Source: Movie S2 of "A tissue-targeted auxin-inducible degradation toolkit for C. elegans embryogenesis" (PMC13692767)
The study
The authors build C. elegans strains making the plant protein TIR1(F79G) from different tissue promoters, so that adding an auxin analog should target AID*-tagged proteins for destruction in chosen embryonic tissues.

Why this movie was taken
It is a gallery of strains, tested on one substrate. Green is AID*::GFP::MAD-1, a nuclear envelope protein present in all tissues. Red is mCherry::H2B, a nuclear marker made from the same operon as TIR1; the Pmex-5 strain lacks it. Ten labelled promoters, five per block: intestine, pharynx, muscle, skin (epidermis; two), then neurons (two; Pdyf-7 is for sensory neurons), pan-tissue (two), maternal. In each block, the upper row is without auxin, the lower with 50 µM. Pcnd-1, Prps-27, Peft-3 and Pmex-5 are single-copy insertions; the others are arrays. The movie pauses to outline target tissues in white. Spinning-disk confocal, 60X; the methods give 20 min intervals, but no clock or scale is printed.

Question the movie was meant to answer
In each strain, where and when is the red marker seen, and how does the green signal compare with and without auxin?

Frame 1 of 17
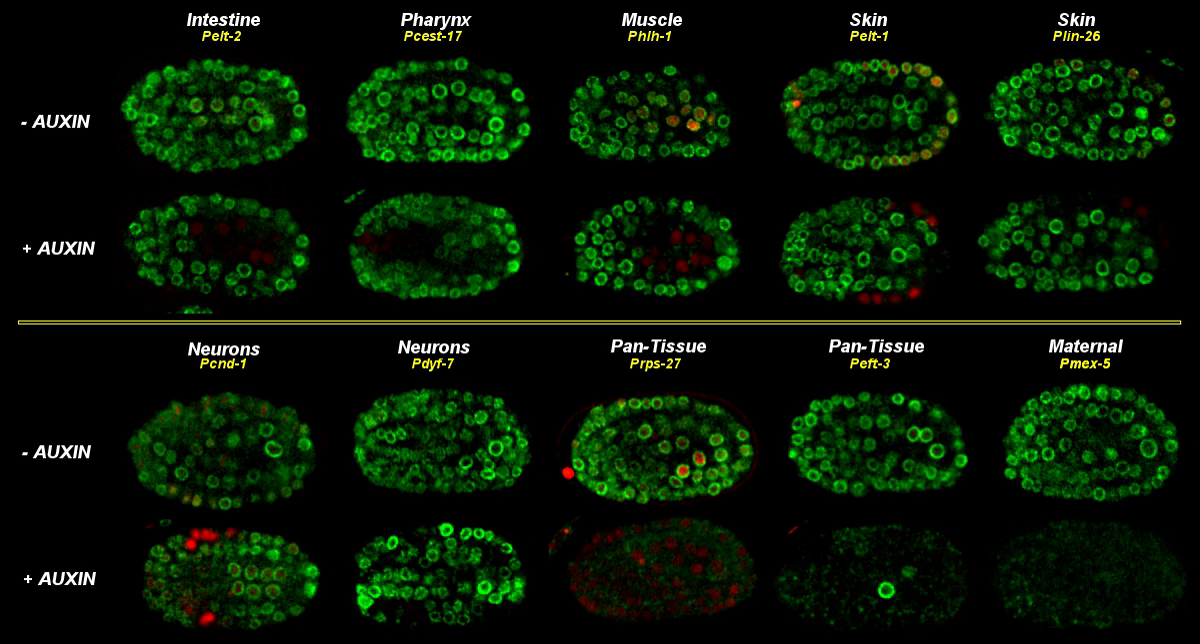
These are *C. elegans* embryos in their eggshells, still ovoid and packed with small nuclei, before the body elongates. Every tissue makes AID*::GFP::MAD-1, which rings nuclei at the envelope. TIR1(F79G) is a plant F-box protein: with the auxin analog it should bind the AID* tag and recruit the worm's own ubiquitin ligase, sending MAD-1 to the proteasome. mCherry::H2B, from the same operon, marks cells where the promoter has fired. The experiment asks whether MAD-1 vanishes only in those cells, and when.

Several promoters are already active. Without auxin, H2B-positive gut (Pelt-2), muscle (Phlh-1) and epidermal (Pelt-1) nuclei keep MAD-1 rings, so TIR1 alone does not abolish it. With auxin, matching nuclei carry H2B but lack rings, while neighbours stay ringed: loss is cell-restricted. Treated Pcnd-1 has the brightest H2B, in ringless lateral head nuclei. Pcest-17 and Plin-26 mark only a few faint nuclei. Pdyf-7 is barely starting: untreated, a faint anterior patch keeps rings; with auxin, a ventral patch with at most a trace of H2B already lacks them.

Treated Prps-27 and Pmex-5 embryos have both lost essentially all rings, leaving a similar faint haze. Peft-3 spares one sharp, bright nucleus and a second, blurred beside it, possibly germline precursors that repress the transgene.

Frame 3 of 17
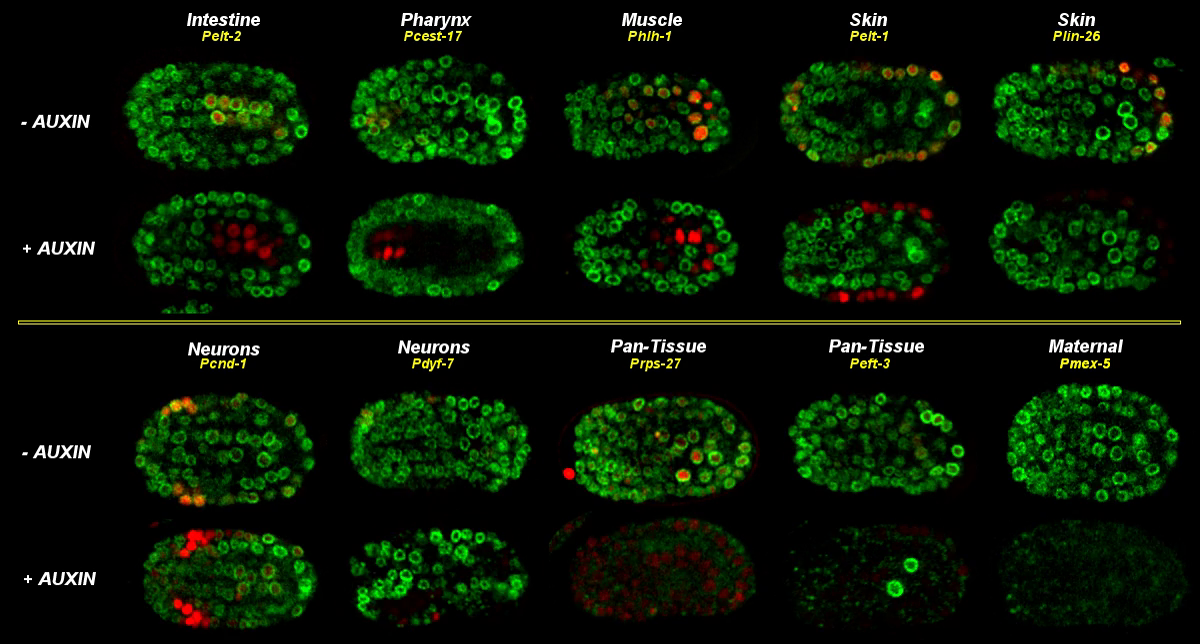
Tissue programmes are ramping up over roughly 40 min (by the methods' interval), and TIR1 should rise with H2B because the two share an operon. Gut, muscle and epidermal H2B brightens; Pcest-17 now marks a clear anterior cluster of pharyngeal precursors, and Pdyf-7 shows its first distinct nuclei. Without auxin these cells keep their MAD-1 rings even as H2B climbs. With auxin, the strongly marked gut, pharyngeal, muscle and skin nuclei stay ringless, so degradation is keeping pace with new MAD-1 synthesis.

Pcnd-1 suggests a dose effect: with auxin, bright head clusters lack rings, while weakly H2B-positive nuclei, including two mid-body rows that are probably gut, keep them, perhaps because TIR1 is still too scarce. Yet the ventral Pdyf-7 patch is ringless with even fainter H2B, so H2B level does not predict loss equally in every strain. The ringless interior of the Pcest-17 auxin embryo extends beyond its visible H2B, perhaps through undetected expression or focal depth.

In Peft-3 with auxin the second spared nucleus has come into focus beside the first, which fits the paired germline precursors Z2 and Z3. Some embryos begin to indent, suggesting the start of elongation.

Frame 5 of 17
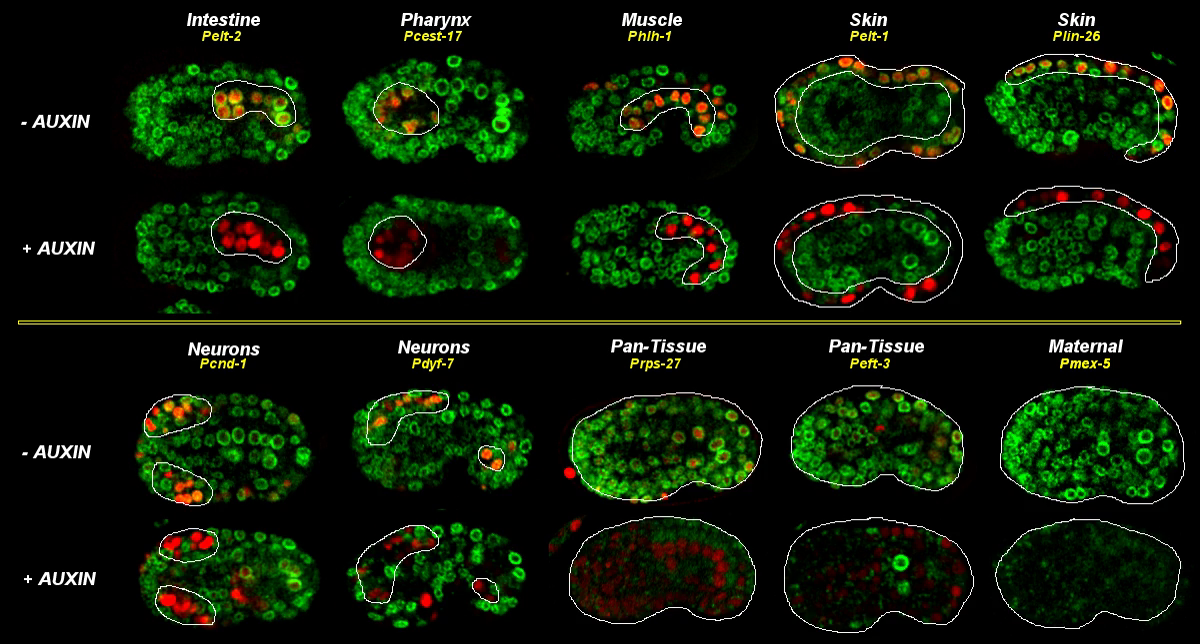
The embryos are entering elongation: most now indent ventrally toward bean or comma shape, and tissues are becoming recognisable as organs. Even the Pmex-5 embryo, still without clear MAD-1 rings, bends, so losing MAD-1 has not stopped morphogenesis so far.

Pdyf-7 changes most, going from a few faint nuclei to clear head and tail groups, probably as sensory neurons are born and begin differentiating. Those nuclei keep MAD-1 without auxin and largely lack it with it. In Plin-26 with auxin, the dorsal epidermis was already ringless while H2B was faint and has since brightened; Peft-3 and the ventral Pdyf-7 patch show the same order. Low TIR1 may therefore suffice there, or mCherry may mature slowly.

Specificity has limits. Faint H2B now appears in the ringless posterior interior of the Pcest-17 auxin embryo, supporting weak expression beyond the pharynx. A few posterior Pelt-1 skin nuclei lack H2B and keep dim rings, possibly from array mosaicism. Treated Peft-3 still has its spared pair, one sharp and the other blurred just below focus.

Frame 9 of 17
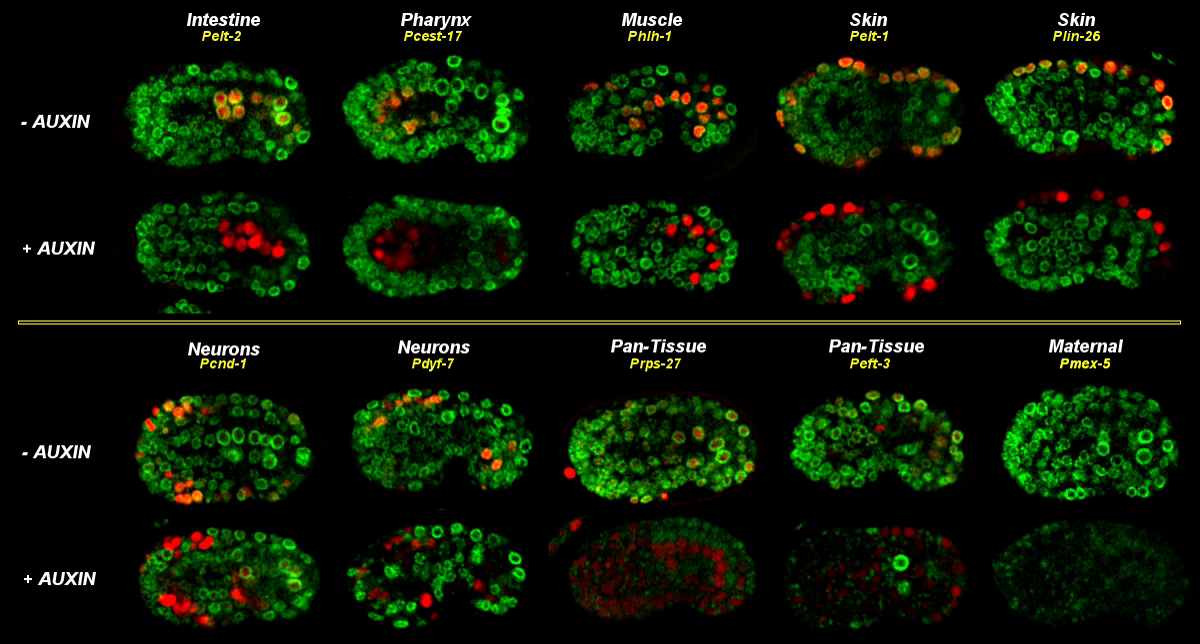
The embryos show no measurable development here: every nucleus I can follow, and each ventral indentation, holds its position, so this is the same moment held still for the tissue outlines. H2B and MAD-1 levels are unchanged too, so this interval says nothing about the rate of degradation or elongation.

With the outlines gone, this comma-like stage shows that TIR1 expression does not stop at the outlined tissues. In the Pdyf-7 auxin embryo, a bright H2B nucleus on the ventral side, outside both outlined groups, also lacks a ring; it is either another sensory neuron or off-target expression. The Pcnd-1 auxin embryo has H2B in mid-body nuclei beyond its head clusters, and some weakly marked posterior nuclei keep rings, fitting the dose effect. Prps-27 with auxin keeps a faint green band along its dorsal side, but it forms no rings and is no brighter than the haze in treated Pmex-5. Clearance at the envelope therefore looks as complete as with maternal TIR1, and the band may be dispersed protein or background.

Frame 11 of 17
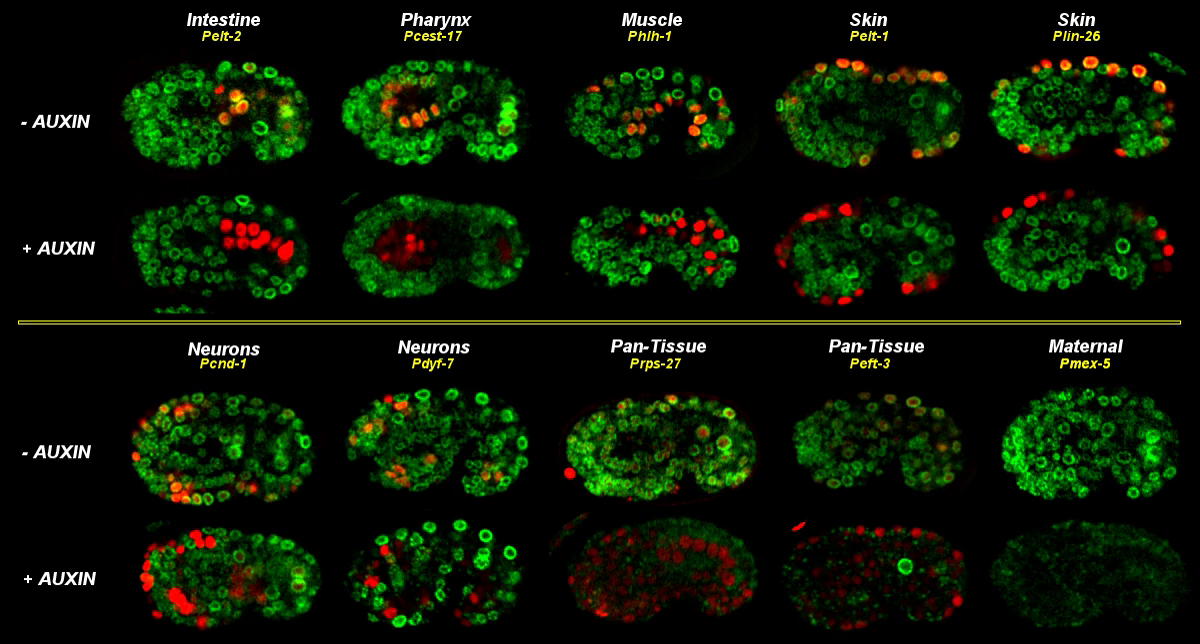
The embryos have resumed developing and their organs are taking shape as the body bends. The ventral cleft deepens in most embryos, treated or not, so they are now at about comma stage, when epidermal cells probably begin contracting to drive elongation. In the Pelt-2 auxin embryo, ringless gut nuclei line up in two neat rows, as expected when intestinal cells polarise around their future lumen. Untreated Pcest-17 nuclei form a curved file outlining the pharynx and keep their MAD-1 rings. Gut cells therefore appear to organise normally despite losing MAD-1.

TIR1 expression still seems to be rising in some strains: H2B is brighter in Pcnd-1 head cells and the outer Peft-3 nuclei with auxin. The single sharply ringed Peft-3 nucleus persists, consistent with a silenced germline precursor. Pmex-5 with auxin still shows no clear rings.

Untreated Peft-3 has dimmed by more than a third in MAD-1, but its H2B-positive nuclei remain ringed. The dimming spans the whole embryo, weakly marked nuclei included, and H2B dips slightly too, so focus or illumination explains it better than auxin-independent loss.

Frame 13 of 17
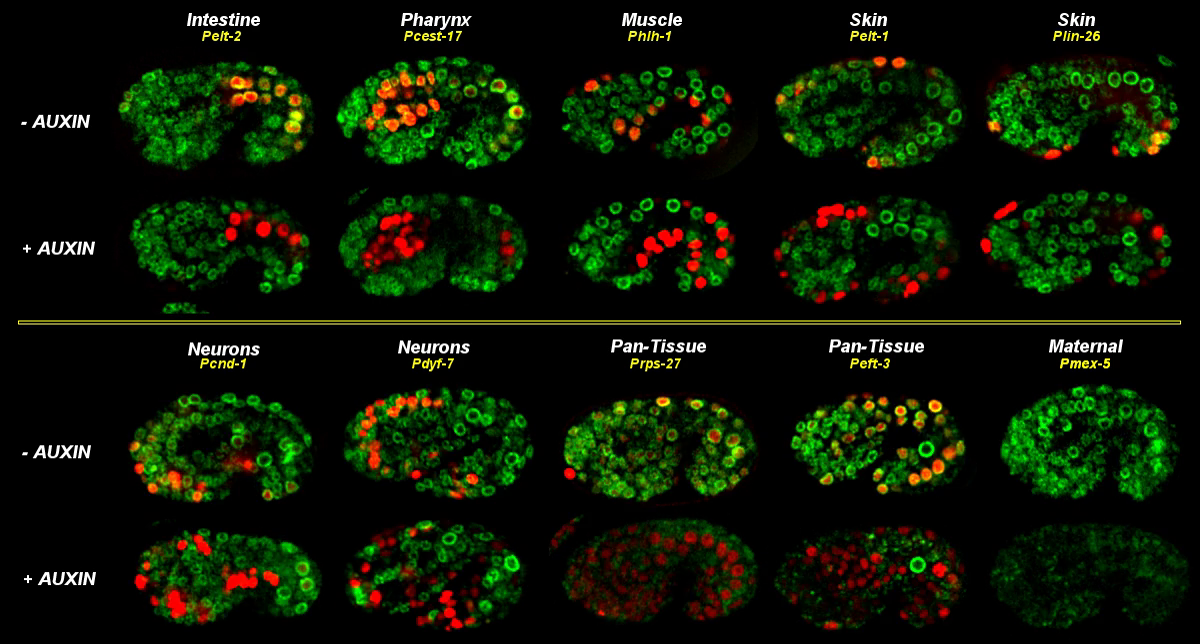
The embryos keep bending, with the tail folding beneath the body in most of them, probably between comma and 1.5-fold stage. The organs bend too: with auxin, ringless Phlh-1 muscle nuclei now form an arc around the ventral cleft, and Pelt-2 gut nuclei curve toward the tail. Bending continues in treated and untreated embryos alike.

H2B roughly doubles in both Peft-3 embryos and in Pcest-17, so TIR1 output is probably still climbing. Untreated Peft-3 also explains the spared nucleus. One large nucleus there has a bright MAD-1 ring but no H2B, while its neighbours carry both, so the ringed nucleus with auxin most likely escapes because it makes no TIR1, as expected of a germline precursor; other *eft-3* TIR1 lines are described as pan-somatic (PMC8335552). MAD-1 has recovered across this embryo, as expected of a passing change in focus or illumination.

Pcest-17 H2B is now strong in the pharynx and clear in posterior nuclei with either treatment, confirming expression beyond the pharynx. In Pcnd-1 with auxin, a bright, ringless row beside the cleft may be ventral cord motor neurons, a group where *cnd-1* reporters are known to be active (PMC7466980).

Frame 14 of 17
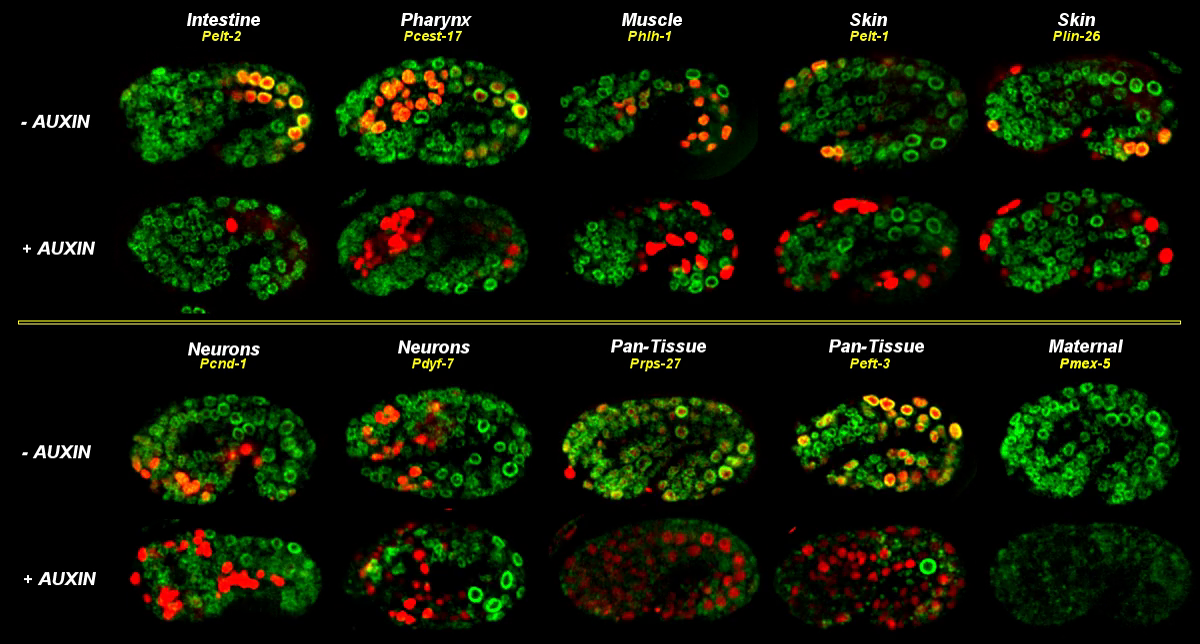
The embryos are now elongating as well as bending, as circumferential contraction of the epidermis probably squeezes the body longer. The clearest case is untreated Peft-3, whose tail now lies beneath the trunk along a long cleft, at roughly 1.5-fold or slightly beyond. The treated Pelt-1 embryo folds similarly, although many of its H2B-marked skin nuclei lack MAD-1 rings, so this loss has not visibly blocked elongation.

Marked cells move with their organs. Untreated Pelt-2 gut nuclei form an ordered curve into the tail, still ringed. Treated Phlh-1 muscle nuclei remain ringless, and several look stretched, from tissue elongation or from bright neighbours merging; twitching is a less likely cause, since muscle activity is reported to begin only at about 1.7- to 1.8-fold (PMC11189629). Only one gut nucleus stays bright in treated Pelt-2, most likely because turning carried the others out of focus rather than because expression stopped.

The spared nucleus in treated Peft-3 keeps its ring, so its escape is lasting. Treated Pmex-5 still shows no rings, yet its faint outline has a cleft deep enough to separate tail from trunk, so its morphogenesis is continuing.

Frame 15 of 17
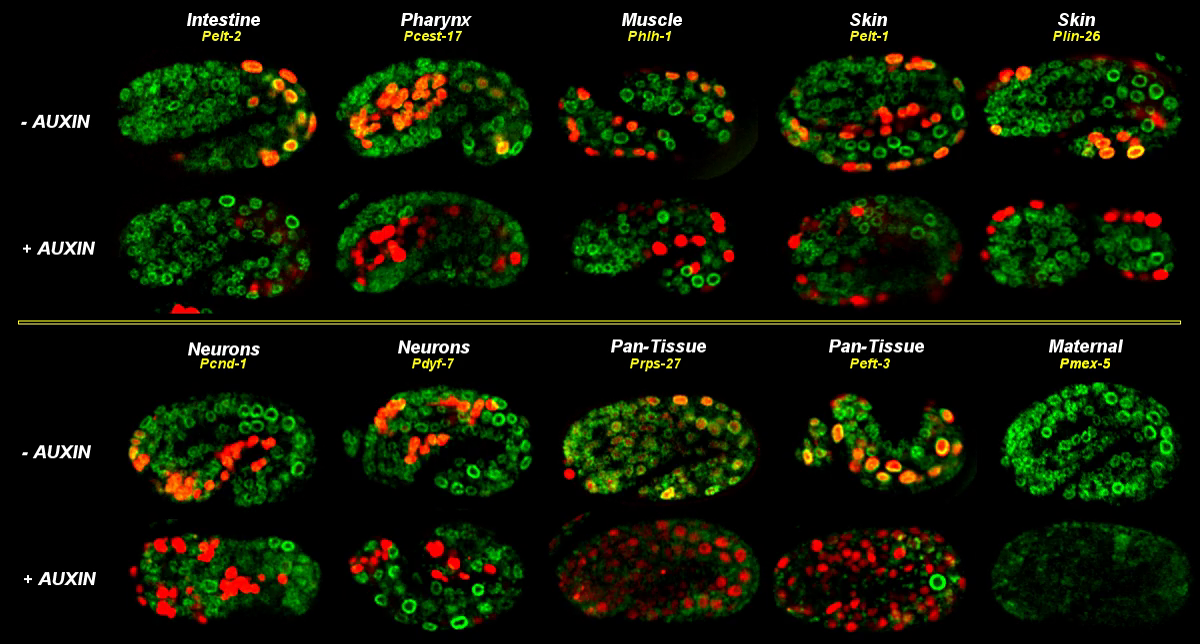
The embryos keep elongating, and their bodies now fold back inside the eggshell. In untreated Phlh-1 and Pelt-1 embryos the cleft between trunk and tail is long, at perhaps 1.5- to 2-fold, and marked muscle and skin nuclei lie in files along the body wall. Treated Pelt-1 and Plin-26 embryos are also deeply folded, so epidermal MAD-1 loss still does not visibly block elongation.

Untreated Peft-3 and Phlh-1 and treated Plin-26 change orientation abruptly, their clefts now opening on another side. Early muscle twitching probably helped roll them, though one frame per 20 min cannot show the movement. Rolling or focus probably also explains why treated Pelt-2 now shows only faint gut H2B.

With auxin, strongly marked nuclei remain ringless and Peft-3's spared nucleus keeps its ring. Without auxin, marked Pelt-1 nuclei, which had matched unmarked nuclei in MAD-1, now carry about 70%, and Phlh-1 muscle nuclei about half. MAD-1 is dim in its own signal, so H2B glare is not the whole explanation. Slight auxin-independent degradation is possible, as reported for TIR1 elsewhere (PMC7252403), but different, flatter nuclei are now in view and cell types may differ in MAD-1.

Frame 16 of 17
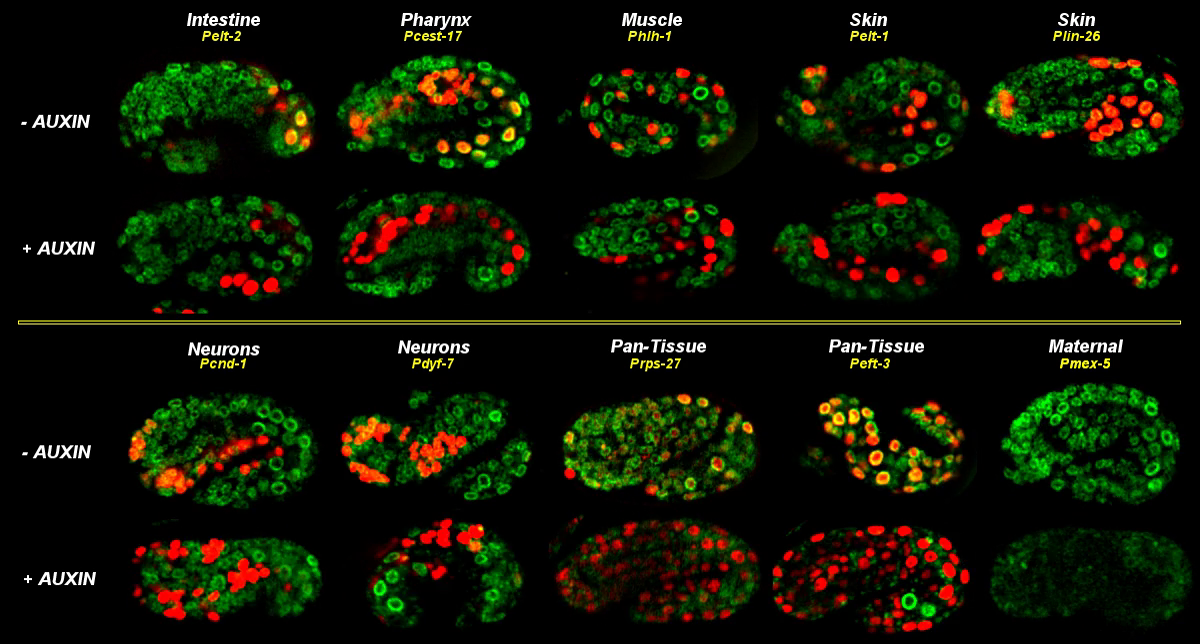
The embryos now shift position within the eggshell, in both treated and untreated strains, probably because body-wall muscle is twitching, which others place from about 1.7- to 1.8-fold onward (PMC11189629). Both Pdyf-7 embryos show it best: between frames, their folds and marked neuron clusters take a new orientation. Muscle contraction itself is not resolved at this interval.

Turning brings hidden cells back into focus. Treated Pelt-2 again shows a row of large, strongly H2B-positive, ringless gut nuclei, so the earlier fading was indeed positional and expression had persisted. In untreated Pcest-17, a file of large, ringed, H2B-positive nuclei runs through the posterior body, probably gut; matching treated nuclei lack rings, so degradation extends beyond the pharynx.

A few treated Pdyf-7 nuclei carry H2B with some MAD-1 signal, perhaps neurons that switched on late, or overlap with neighbours. Untreated Pdyf-7 clusters keep MAD-1 signal. In treated Peft-3 both spared nuclei are visible again, one sharply ringed and the other blurred beside it, neither with H2B. The pair has therefore escaped together throughout, as expected of Z2 and Z3. Treated Pmex-5 still lacks clear rings.

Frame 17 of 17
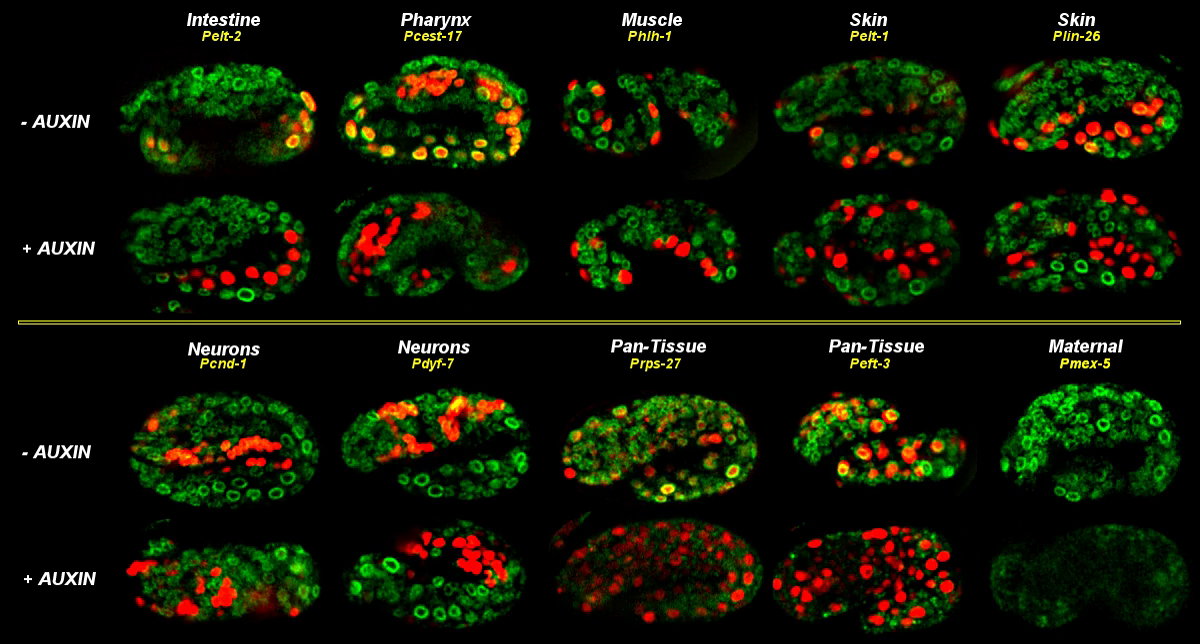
The embryos keep turning inside their shells, and TIR1-dependent loss still follows cell identity. Treated Pelt-2 shows this best: a long curved file of large, H2B-positive gut nuclei lacks MAD-1 rings, while an unmarked nucleus right beside it keeps a bright one. The matching file in untreated Pcest-17, probably gut, now runs through much of the posterior body with rings intact.

In treated Pdyf-7, most marked neurons are ringless, but a few at the edge of the cluster still overlap MAD-1, either late-expressing neurons or neighbours above and below. Untreated Pcnd-1's probable ventral cord row keeps only about half to two-thirds of the MAD-1 typical of unmarked nuclei, and the marked nuclei across the cleft keep less. Auxin-independent loss therefore remains possible there, although small neuronal nuclei may simply carry less MAD-1.

Treated Peft-3's spared pair is no longer visible; the embryo has shifted, so both most likely left focus, but late degradation cannot be excluded. Untreated Peft-3 now shows a matching pair near the tail, bright in MAD-1 and without H2B, which supports Z2 and Z3. Treated Pmex-5 still shows no rings, yet its outline has changed, so it is still bending or rolling.

